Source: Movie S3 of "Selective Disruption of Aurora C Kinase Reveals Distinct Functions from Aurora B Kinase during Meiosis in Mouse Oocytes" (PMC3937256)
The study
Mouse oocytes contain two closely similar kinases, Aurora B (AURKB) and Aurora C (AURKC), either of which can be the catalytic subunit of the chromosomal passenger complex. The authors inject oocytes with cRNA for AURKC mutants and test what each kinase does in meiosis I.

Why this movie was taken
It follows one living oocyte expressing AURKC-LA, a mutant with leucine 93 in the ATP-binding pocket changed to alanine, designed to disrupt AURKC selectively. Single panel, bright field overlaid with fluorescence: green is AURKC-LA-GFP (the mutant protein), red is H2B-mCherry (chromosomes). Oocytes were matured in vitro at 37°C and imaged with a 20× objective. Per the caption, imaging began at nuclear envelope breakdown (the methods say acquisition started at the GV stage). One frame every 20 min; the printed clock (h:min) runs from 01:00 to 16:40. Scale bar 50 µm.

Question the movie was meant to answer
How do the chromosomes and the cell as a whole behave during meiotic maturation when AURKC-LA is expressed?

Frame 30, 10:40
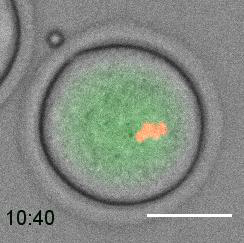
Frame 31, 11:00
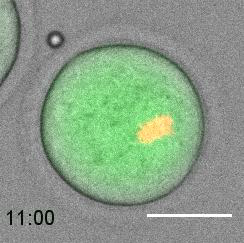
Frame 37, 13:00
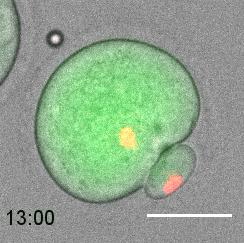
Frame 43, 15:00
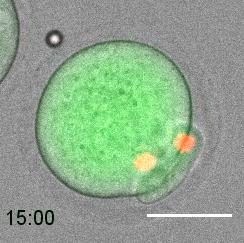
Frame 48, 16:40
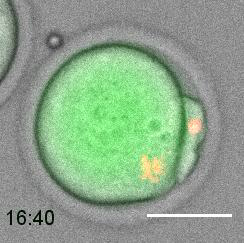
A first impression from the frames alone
Round GFP-excluding bodies appear at division and persist beside the chromosomes. Seen: at 12:20 a dark, AURKC-LA-GFP-poor patch lies beside the inner chromosome set. By 13:00-13:20 a discrete round dark body a few µm across sits between that set and the furrow. Two such bodies are clear at 14:40, 16:00 and 16:40. They contain no H2B-mCherry and keep roughly the same place for over 3 h while the polar body moves past. None is obvious in this region before anaphase, and the notes do not explain them. Inference: they could be vacuoles from membrane internalised during furrow ingression, swollen endosomes or ER, or lipid. A nuclear-envelope compartment lacking chromatin is less likely. Formation at the division site would link them to abnormal cytokinesis, where the passenger complex normally acts. They may instead be ordinary vacuoles uncovered by focus or by the brighter display after 11:00.

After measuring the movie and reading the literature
Dark granules by a dividing egg, origin unknown
In the one mouse egg cell filmed through division, one and later two dark granules about 5 µm across become visible beside the division site, but they are dark in ordinary transmitted light, show no measurable lack of the green mutant protein, and may be ordinary inclusions that moved or clumped there.

What cannot be tested comes first. Only one AURKC-LA oocyte is filmed through a complete division, the control movie ends before anaphase, and no membrane marker or z-stack is available. Cause and identity of the bodies are therefore open.

The bodies themselves are real. Beside the division site, round dark body A is present in 13 of 13 frames from 36 to 48, mostly about 5-6 µm across and 18-33% darker than its surroundings; body B is measured from frame 42 on. Neither carries H2B-mCherry. Movie S5 shows them too, but it is the same oocyte.

The description 'GFP-excluding' is not borne out. Green is laid over bright field, so anything optically dark looks like a hole. After subtraction A shows no dip and B at most 4%, whereas an artificial 30% hole came back as about 20%. The subtraction is imperfect: A looks slightly brighter in green than its surround, clipping does not explain this, and matching for bright-field darkness removes only much of it. Shallow exclusion remains possible. Figure 8A, printed without GFP, still shows the dark patch and body.

Whether they arise at division is uncertain. Measurements against my reading: strong size-matched dark blobs occur in 2 of 34 frames up to frame 34 but in 12 of 13 frames after division, and matched-focus frames before anaphase lack A at its later position. The undivided AURKC-LA oocyte of S2 has none in 41 frames. On the other side, smaller granules and a dark cluster lie near the spindle in frames 29-34, and B is first measured about two hours after anaphase. In the single AURKC-DN oocyte, dark bodies are present from 01:00, and one comes to lie beside the chromosomes at the polar-body neck and then moves away. The control oocyte also has dark blobs of similar contrast before anaphase (18 of 19 frames). No granule could be followed into A or B.

The best reading, inferred, is ordinary inclusions moving or clumping near the spindle (0.6); new compartments made at division keep 0.2. Nearest known are endosome-lysosome assemblies, up to 7-8 µm, that grow by joining during mouse oocyte maturation; their place under the plasma membrane fits poorly. The paper scores no cytokinesis failure with AURKC-LA, so a link to abnormal cytokinesis has no support here. The paper prints the bodies in Figure 8A, and no comment on them was found. Figures 6 and 7 add nothing on them. This is a single-oocyte observation of low interest.

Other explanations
1) New vacuoles or compartments formed at division (furrow membrane, swollen endosome or ER): 0.2. For: 2 of 34 versus 12 of 13 frames; absent at A's place in matched-focus frames before anaphase; dark patch at 12:20. Against: the patch in frame 35 precedes the visible furrow of frame 36; B first measured at 14:40, about 2 h later; no membrane marker. 2) Focus, z-movement or display only: 0.13. For: focus alternates and bright-field contrast rises with time. Against: matched-focus frames before anaphase lack A; A persists in both focal settings. 3) AURKC-LA-specific cytokinesis defect: 0.04. Against: 0% cytokinesis failure in Fig 8C; no dividing control. 4) Chromatin-free nuclear-envelope compartment: 0.03. No marker; no H2B and no strong GFP hole.

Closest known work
Nearest: PMC11913445 (opened, passages): spherical endosomal-lysosomal assemblies in mouse oocytes, up to 7-8 µm in MII, growing by joining during maturation, with cytosolic contents. Same: size, shape, stage. Differs: RAB/LAMP1 stains and EM; beneath the plasma membrane, excluded from the metaphase plate region; not tied to the furrow. PMC6959240 (opened, passages): ER-like vesicles and mitochondria round the MI spindle. Differs: no persistent 5 µm bodies described in the passages read. PMC11095938 (opened, passages): ER and mitochondria at the spindle periphery, clumped on FMNL2 depletion. PMC13373198 (abstract only). Left as new: only the unlabelled bright-field sighting beside the division site, in one oocyte. No paper on such bodies in AURKC mutants was found.

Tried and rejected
Strong GFP exclusion: not supported, by subtraction with an imposed-hole control. Green clipping as the reason for A's apparent GFP excess: rejected. Pure focus or display artefact: unlikely. Chromatin content: rejected, no H2B. S5 as a replicate: rejected, same oocyte. AURKC-LA specificity: untestable. Tracking A or B back before frame 35: not achieved.

